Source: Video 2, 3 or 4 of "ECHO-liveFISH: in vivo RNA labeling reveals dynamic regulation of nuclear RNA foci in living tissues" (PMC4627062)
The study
The authors electroporate ECHO probes, short oligonucleotides whose thiazole orange dye (D514) lights up on binding the target RNA, into the cerebellum of living P7-9 ICR mice, then image endogenous nuclear RNA in acute brain slices.

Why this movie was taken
To follow labelled RNA inside individual nuclei of cerebellar granule cells in living tissue, without drug treatment. The probe targets poly(A) RNA (D514-(U)22, Video 2), U3 snoRNA (D514-U3, Video 3) or 28S rRNA (D514-28S, Video 4). Single greyscale panel: brightness is probe fluorescence; bright spots within nuclei are concentrations of target RNA. Confocal imaging of a slice kept at 37°C; one frame per minute, clock 0 to 39 min, 40 frames. No scale bar.

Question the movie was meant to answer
How do the position and brightness of individual nuclear RNA foci behave over time in living brain tissue?

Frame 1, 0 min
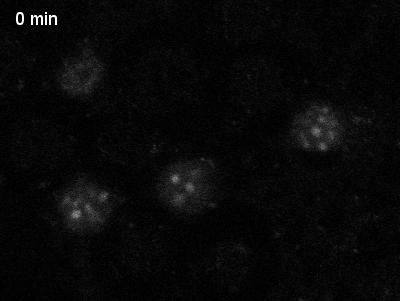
Granule neurons of the young mouse cerebellum keep their RNA sorted into nuclear compartments that have no membrane, and the probe lights up where its target gathers. In mammalian nuclei, poly(A) RNA concentrates in speckles, bodies rich in splicing factors beside active genes. U3 snoRNA and newly made 28S rRNA concentrate in nucleoli, where ribosomal RNA is transcribed, cut and assembled with proteins. Nucleoli persist while their molecules exchange with the nucleoplasm (PMC7140423), so a focus can hold its place while its RNA content rises or falls. The movie tests whether that happens in undrugged tissue.

At the start, three nuclei are already organised, each with about three to eight compact foci of unequal brightness over a dimmer nucleoplasmic haze, probably dispersed target RNA plus some unbound probe. U3 snoRNA is the likeliest target: this recording falls between the poly(A) and 28S movies in the paper's numbered series. Speckles in the poly(A) movie are larger, partly merged and fill more of the nucleus. The foci here are then probably small nucleoli, which small neurons tend to keep in numbers, or Cajal bodies, which also hold snoRNAs (PMC7865916). A fourth nucleus is diffuse with no clear focus; it may have taken up less probe or lie partly out of the optical section. The dark tissue between them is surely full of cells, most of them carrying little or no probe. One frame cannot show whether the foci are stable.

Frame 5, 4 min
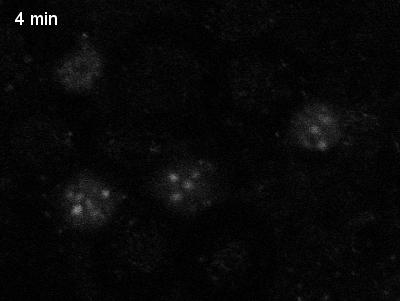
The granule neurons keep the same basic arrangement of RNA bodies over these four minutes, while the apparent RNA content of single bodies varies. In the central nucleus the two main foci hold their spacing. The focus below them sharpens from a blur, and a faint fourth appears toward the nuclear edge by 3 to 4 min. In the lower-left nucleus the brightest focus persists and the one near the opposite edge becomes compact, while a middle focus, clear at 2 min, fades. The nucleus farthest from these two loses contrast in its smaller foci, leaving about three clear ones.

Stable spacing fits bodies held in place by surrounding chromatin, which in other cells confines them to small local movements. The brightness changes could be RNA exchanging with the nucleoplasm, but the onset around 3 min in several nuclei, some sharpening and one blurring, points more to slight tissue movement through the thin optical section. RNA gain or loss is therefore not yet shown.

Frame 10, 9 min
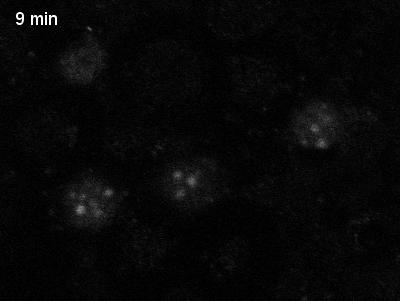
In the central granule neuron, the balance of detectable RNA between neighbouring bodies shifts while their layout largely holds. Its three main foci keep nearly the same triangle, but the middle one, dimmer than its upper neighbour at 4 min, draws level with it from about 6 to 8 min and is the brighter by 9 min. The faint fourth focus is lost over the same minutes. In the lower-left nucleus the two dominant foci persist throughout, and its weaker foci only flicker.

Because that nearby nucleus keeps its main pattern, a uniform focus drift explains the reversal less well than it did the earlier changes. RNA exchange between bodies and nucleoplasm is possible, but a slight tilt of this one nucleus through the optical section could do the same. The farthest nucleus keeps its central and edge foci while the upper one fades.

The diffuse nucleus, still without foci, shifts a little farther than the others, together with the bright speck beyond it. This could be local tissue deformation or slow cell movement, since many granule neurons migrate at this age.

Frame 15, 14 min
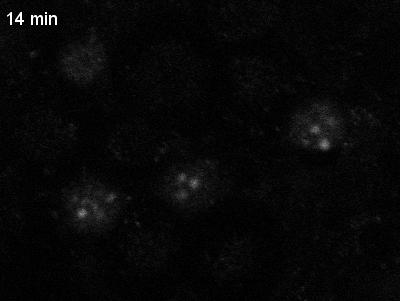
In the farthest granule neuron, one RNA body now gains detectable signal. Its edge focus, similar in peak brightness to the central one at 10 to 11 min, becomes about half as bright again by 13 to 14 min. Target RNA may be accumulating there, but the central and upper bodies also brighten slightly in the same minute, which suggests that the nucleus moved a little into the optical section.

In the lower-left nucleus, the brightest focus persists while the one toward the central nucleus and several weaker foci lose contrast. The central nucleus keeps its brightness order, so the earlier reversal lasted, but its triangle is narrowing: the upper body dims and now lies visibly closer to the middle one, at about three-quarters of their starting distance, while the middle and lowest bodies keep theirs. The upper body may be moving through the nucleus, or the nucleus may be tipping about the line through the other two, which would both shorten the projected distance and take the upper body out of focus. Bleaching alone cannot produce these opposite trends.

The diffuse nucleus stays nearly in place while the lower-left nucleus shifts slightly away from it. The two therefore do not move as one block, but whether cells or tissue move is not shown.

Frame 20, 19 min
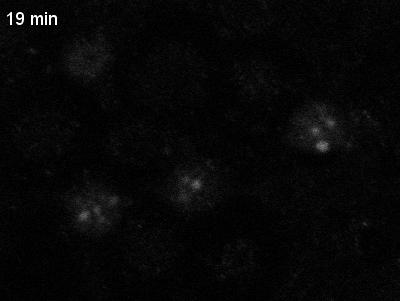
The granule neurons now differ in how much target RNA their bodies show. In the central nucleus the middle focus stays bright, while its upper neighbour dims steadily and the lowest spreads into the haze, so one body dominates where three stood. As the upper body dims it keeps closing on the middle one, to about two-thirds of their starting distance, while the middle and lowest bodies stay equally far apart. Dimming and apparent approach in step are what a tipping nucleus would give; true movement of the upper body within the nucleus is the alternative.

The farthest nucleus keeps its layout and goes the other way in signal: its edge focus keeps its earlier gain and looks broader from about 17 min, and its upper focus, which faded by 9 min, is distinct again near its old place by 19 min. That return suggests the body persisted, either refilling with RNA or re-entering the optical section; a new body assembling there is less likely. In the lower-left nucleus the brightest focus softens while a middle one becomes clearer.

The diffuse nucleus moves slightly farther from the lower-left one, so slow relative movement goes on in the slice. Tilt of individual nuclei therefore remains a strong rival to RNA exchange, and bleaching may add to the losses but cannot explain the gains.

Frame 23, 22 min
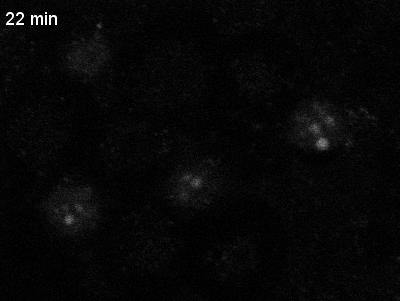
The lower-left granule neuron's nucleus moves as a unit and carries its RNA bodies with it. It travels about two-fifths of its own diameter away from the central nucleus, over a fifth of it between 19 and 20 min, while the other three labelled nuclei barely shift. The whole interior swings by roughly 25° in that first minute and about 30° by 21 min, and the brightest, middle and edge foci keep their spacing. The nucleus therefore turns with its interior intact; the bodies are not wandering through chromatin.

The faintly labelled cells around it shift by no more than about a tenth of a nuclear diameter, so a pull on the whole tissue explains this step poorly. Migrating granule neurons elsewhere move the nucleus with dynein and kinesin-1, and kinesin-1 also rotates it (PMC11310688), so a motor-driven nuclear step is the better guess. Without a membrane label, the nucleus cannot be told from the whole cell moving.

The edge focus spreads into haze by 22 min, and a lower weak focus is already lost at 20 min. A turn that also carries them out of the section explains this more simply than RNA release. In the undisplaced farthest nucleus, the bright edge body persists. In the central nucleus, the upper and middle bodies end their apparent approach at about three-fifths of their first distance.

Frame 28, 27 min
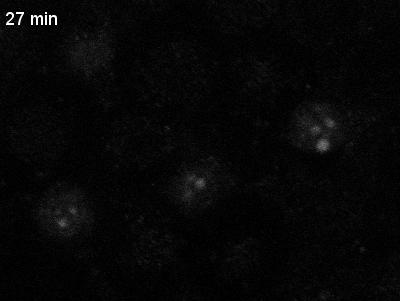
The granule neurons' RNA bodies keep their arrangement while their nuclei move apart. The lower-left nucleus drifts on in the direction of its earlier step, more slowly and turning only a few degrees more: its brightest and middle foci shift together with their spacing unchanged. The central nucleus moves slightly the other way, carrying its dominant focus and two dim partners, so the gap between the nuclei grows by about a fifth of a nuclear diameter. This slowing fits a nuclear step coming to rest. Faint neighbouring cells also creep by a few hundredths to a tenth of a diameter, so slow tissue stretch may account for part of this drift, and migration remains unproven.

In the lower-left nucleus the middle body, weak at 22 min, becomes clearer and comes closest to the brightest at 24 min, then stays visible as the weaker of the two. Such a return, soon after the turn, probably reflects focal position more than RNA exchange. The farthest nucleus keeps its triangle and bright edge body, whose gain has now lasted over ten minutes and is no momentary fluctuation. Its central body fades meanwhile, so that the upper one matches or outshines it.

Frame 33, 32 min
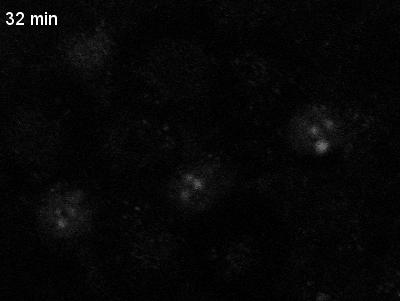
The central granule neuron partly recovers its three-body pattern. The upper and lower foci, dim beside the dominant one since about 19 min, regain contrast from 28 min; by 30 min the upper reaches about three-quarters of the dominant focus, which has softened. They reappear where they faded, so these bodies probably persisted rather than dissolving and reforming. The triangle does not open again, however: the upper body still lies at about three-fifths of its first distance from the dominant one. A nucleus tipping back should have widened it, so a small shift in depth, bringing the partners into focus as the dominant body leaves it, fits better. RNA refilling remains possible, but the earlier dimming now looks less like lasting RNA loss.

The lower-left nucleus is now almost still, so its earlier movement has paused, while the central one eases slightly back toward it. Its brightest body holds its place but dims, and its middle body weakens from about 28 min and is faint by 32 min.

In the farthest nucleus the upper body weakens from about 30 min, while the edge body stays brightest, its gain now lasting nearly 20 minutes. That persistence suggests a stable, RNA-rich body, though not whether it gained RNA or moved into focus.

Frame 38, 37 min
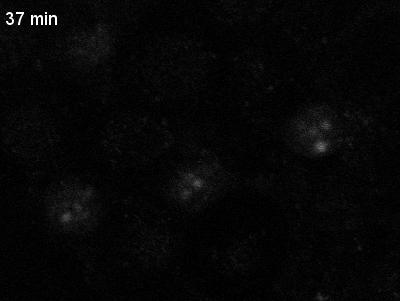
The lower-left granule neuron's nucleus reverses direction, moving back toward the central nucleus by about a fifth of its diameter while the central and farthest nuclei barely shift. It also turns back, by roughly 13°, so both its displacement and its rotation are being undone; it moves most between 32 and 34 min, then creeps on. Its brightest and edge bodies travel with it, and the middle body is visible again from 34 min, weakly at times, so that body was not lost at 32 min. Faint neighbouring cells do not share the return, which makes relaxation of the surrounding tissue an unlikely cause. Granule-cell nuclei elsewhere advance with frequent backward steps and turn as dynein and kinesin-1 act on them (PMC11310688), so motor-driven reversal is a reasonable guess; recoil within this one cell is another.

In the central nucleus, the upper body sinks into haze again from about 33 to 35 min beside the persisting dominant focus, so its recovery was temporary. In the farthest nucleus the central body fades by 36–37 min while the upper one stands out again. The edge body remains brightest but has lost about a quarter of its 30-min signal, faster than the nucleus as a whole dims. Such fading and return at fixed sites suggests lasting bodies seen through small changes in depth, with RNA exchange still possible but unproven.

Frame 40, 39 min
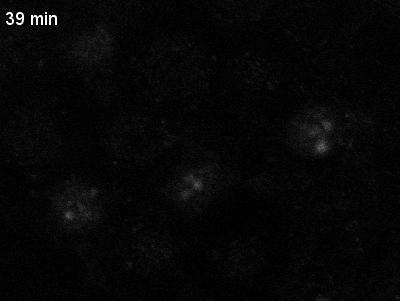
The granule neurons end the recording with their main RNA bodies still recognisable at their sites. In the farthest nucleus the central body, faded at 37 min, is distinct at its old site by 38 min and softer again at 39 min, so that fading was not dissolution. The upper body stays clear. The edge body remains brightest, but its signal has sunk close to its level before the rise at 13 min; it still stands out more than it did then because the rest of the nucleus has dimmed further. In the central nucleus the upper body stays dim and close beside the dominant one. Changes as quick and reversible as those of the central body fit small shifts in depth better than RNA turnover.

The lower-left nucleus moves on toward the central one by about a tenth of its diameter, again faster than in the minutes just before, and turns back several degrees more. Its brightest and edge bodies travel together, so the interior again moves as a unit. It has now regained about two-fifths of its outward path and half of its turn. Such resumed movement fits an active nuclear step at least as well as a passive, decaying recoil.

Across 39 minutes, position within the nucleus is mostly the stable property and apparent brightness the variable one; the narrowed triangle in the central nucleus is the exception. Without depth measurements, RNA exchange remains unproven.

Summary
Granule neurons concentrate RNA in membraneless nuclear bodies, which surrounding chromatin probably holds in place while molecules exchange with the nucleoplasm. At 0 min, three nuclei held about three to eight bodies each and a fourth was diffuse. The main bodies lasted to 39 min, but their signals diverged over a general dimming, probably mostly bleaching. In the central nucleus, the middle body drew level with its upper neighbour at 6–8 min and outshone it from 9 min; the upper one dimmed until about 19 min and recovered only partly and briefly around 28–32 min. The two also drew closer, mostly between 5 and 21 min, to about three-fifths of their first distance, and stayed there. In the farthest nucleus, the edge body brightened by about half at 13–14 min, was strongest from about 22 to 30 min, and then sank back toward its earlier level while remaining the brightest. The lower-left nucleus stepped away at 19–22 min by two-fifths of its diameter, turned about 30°, drifted on until about 27 min, rested, and from 32 min undid about two-fifths of the path and half of the turn, carrying its bodies with it.

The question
Partly. Position is answered fairly well: the main bodies persist for 39 minutes and mostly keep their relative positions. In the farthest nucleus the central-to-edge distance never changes measurably, and in the lower-left nucleus the brightest-to-edge distance is the same at 0, 9, 22 and 39 min despite movement and rotation. The central nucleus is the exception. Brightness changes individually, within a minute or over tens of minutes. Its cause is unanswered, because RNA exchange, tilt, depth and bleaching cannot be separated in one optical plane. The target is most likely U3 snoRNA, from the recording's place in the paper's series and its compact foci, unlike the merged speckles of the poly(A) movie; the bodies would then be nucleoli or Cajal bodies.

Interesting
1. In the central nucleus, two bodies appear to draw closer without fusing while the middle-to-lowest distance is unchanged, and the approaching body dims in step. A tip of around 50° about the line through the other two would explain both, but the brief recovery at 28–32 min came without any widening. True approach, as before nucleolar fusion, is not excluded. Fast z-stacks with a chromatin label would decide.

2. The farthest nucleus's edge body gains signal for over twenty minutes, then declines. Most small foci had already faded by 4 min, well before the rise at 13 min, so direct redistribution from them to it is doubtful; other bodies brightened slightly in the same minute, which points to focus. The rise and later fall are clear, their cause is not. Integrated volume intensity, photobleaching recovery and a second body marker would test it.

3. The lower-left nucleus steps, turns and partly returns on its own, while faint neighbours shift far less and do not return with it. That favours movement of this cell or its nucleus over deformation of the whole slice. Granule-cell nuclei elsewhere advance with frequent backward steps and rotate under dynein and kinesin-1 (PMC11310688). The diffuse nucleus instead drifts by about six-tenths of its diameter over the movie, which could be slow migration or uneven slice movement. Labelling membranes, then inhibiting these motors or myosin II, would separate them.

